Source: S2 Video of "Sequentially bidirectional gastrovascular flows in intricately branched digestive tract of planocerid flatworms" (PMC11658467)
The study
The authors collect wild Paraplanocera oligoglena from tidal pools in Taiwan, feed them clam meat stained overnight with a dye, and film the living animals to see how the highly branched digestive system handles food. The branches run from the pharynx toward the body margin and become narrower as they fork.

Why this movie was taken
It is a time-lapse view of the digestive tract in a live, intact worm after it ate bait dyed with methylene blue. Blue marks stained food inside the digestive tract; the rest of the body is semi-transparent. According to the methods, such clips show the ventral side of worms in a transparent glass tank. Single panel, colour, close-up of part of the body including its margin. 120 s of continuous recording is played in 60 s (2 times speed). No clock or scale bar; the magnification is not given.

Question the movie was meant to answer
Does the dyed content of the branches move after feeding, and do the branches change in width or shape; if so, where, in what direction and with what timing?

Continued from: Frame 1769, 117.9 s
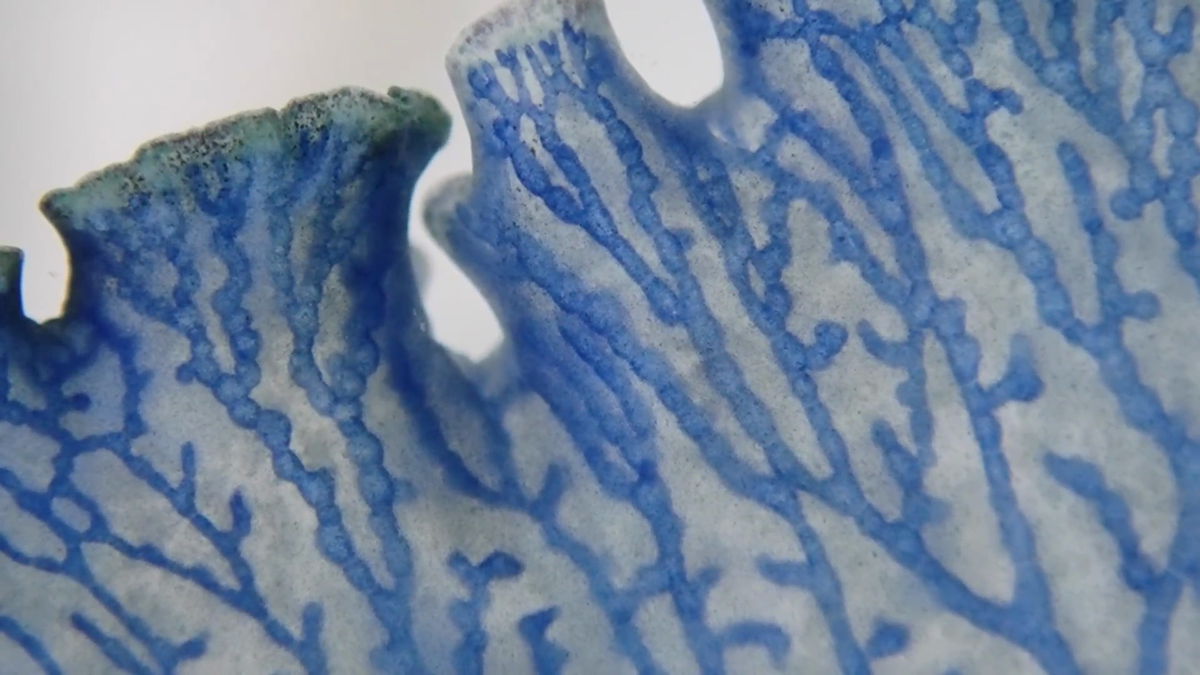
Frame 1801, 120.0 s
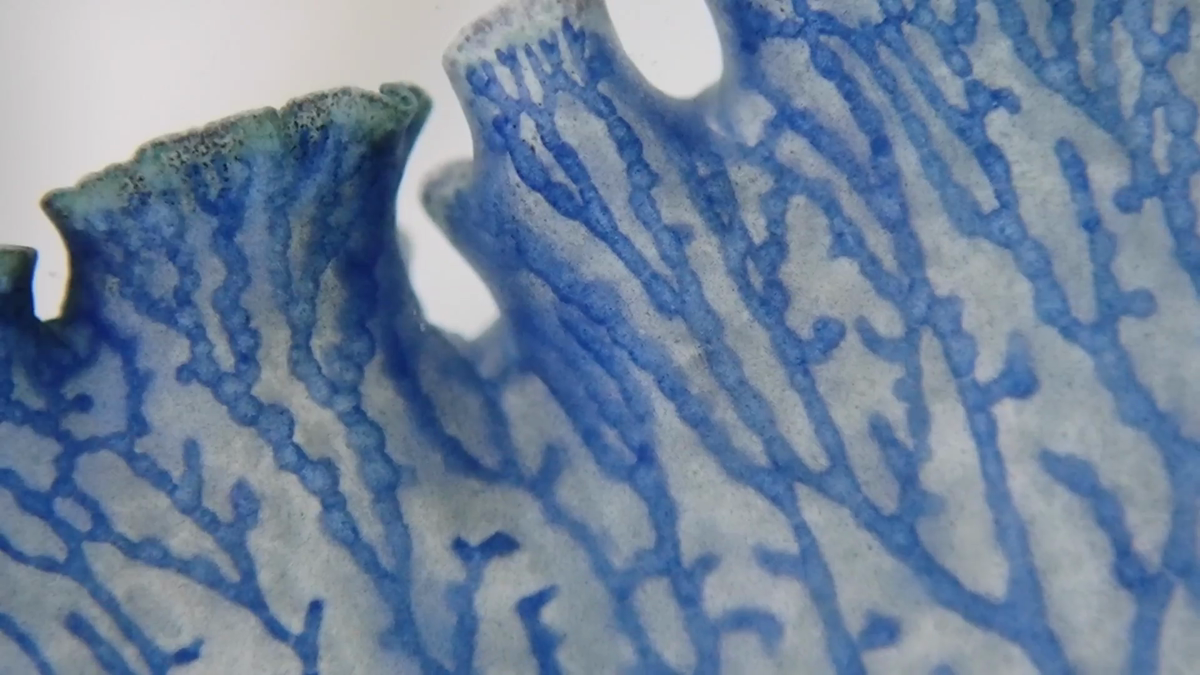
The gut begins another local exchange just as the recording ends, filling from deep to marginal. In the mesh farthest from the fold gap, which had stayed thin and dark since about 79 s, the deepest visible stretch is widest at about 118.5-119 s. It then narrows again while the next stretch outward widens by about a third and grows paler by 120 s; the outermost mesh has hardly changed. A bolus of fluid pushed marginward would produce this order, although no particle shows it. Softer focus there may exaggerate the width, but not the opposite change in the deep stretch.

Nearby blind pockets, one at the mesh's deep end and those below the gap, thin into small, dark stubs, mostly after about 119 s. Muscle around these pockets is probably contracting while the mesh relaxes, and some of their fluid may enter neighbouring tubes.

Below the notch, the long trunk and its wide junction stay full, so control remains regional and the gut ends without a shared phase. The fold's tip swings back from the lobe, reopening the gap, probably through body-wall muscle.

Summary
The worm's blind, branched gut both digests and distributes food. A dyed meal already filled it at 0 s, and its branches then repeatedly widened, narrowed and beaded while their forks kept their layout. Changes travelled along branches in both directions. At 1-9 s a dilation spread from the deep junction toward the margin, and a constriction followed it outward on the pale-lobe side at 8.5-11 s, as marginal beads filled; at 90-97 s the same sequence returned. Between these, constrictions ran inward: along a chain under the pigmented fold (28-31 s), then trunk by trunk across the gap to the deep junction and beyond (32-38 s); again from the fold's mesh (53 s) to the far trunks (61 s); and in that mesh alone (77-81 s), which stayed narrow until almost the end. Reversible necks imply muscle rings contracting quickly and relaxing slowly, under regional control. The margin folded separately, probably through body-wall muscle.

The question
The movie answers much of it. Branches clearly change width and shape: the deep junction is broad at 5 s, narrow at 38 s, broad at 59 s and narrow again at 62 s. Direction and timing of the width changes are also clear: waves pass along a trunk in about 1-3 s, inward (28-36, 53-61, 77-81 s) or marginward (1-11, 90-97 s), and neighbouring regions contract in turn. A local collapse takes about 1 s; recovery is slower and uneven, and the junction regained little width for 20 s until it dilated anew. Movement of contents is strongly suggested by bulges ahead of constrictions, but still inferred: no particle can be followed, deep intestine lies out of view, and focus changes limit fine width comparisons.

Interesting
1. Inward squeezes recurred after about 23-26 s: the deep junction collapsed at about 35 and 60 s, forks below the gap at 33 and 56 s, and the fold's mesh at 53 and 78 s. A pacemaker, spreading sideways from the fold over 7-8 s, could drive this. Confidence is low to moderate, since each site gives only two such events and the marginward waves do not fit the same interval; longer recordings with width traces, then blocking nerve conduction, would test for a rhythm and its origin.

2. Blind side pockets shrink and swell on their own schedules, one swelling as the mesh emptied (77-79 s). They could be overflow or mixing chambers. Their width changes are fairly certain, their function is not; fluorescent beads in the meal would show exchange, and phalloidin staining would show whether they have their own muscle.

3. Some necks vanish (45-50 s), whereas the cleft in the lobe persisted while its neighbours relaxed (70-76 s). Some rings may be sphincters at preset sites, isolating segments for digestion. Visceral muscle surrounds gut branches in planarians [PMC7117911], so muscular rings are plausible here. Confidence is moderate for reversible rings, low for preset sites; mapping necks over many cycles, followed by muscle staining of the same branches, would test this.

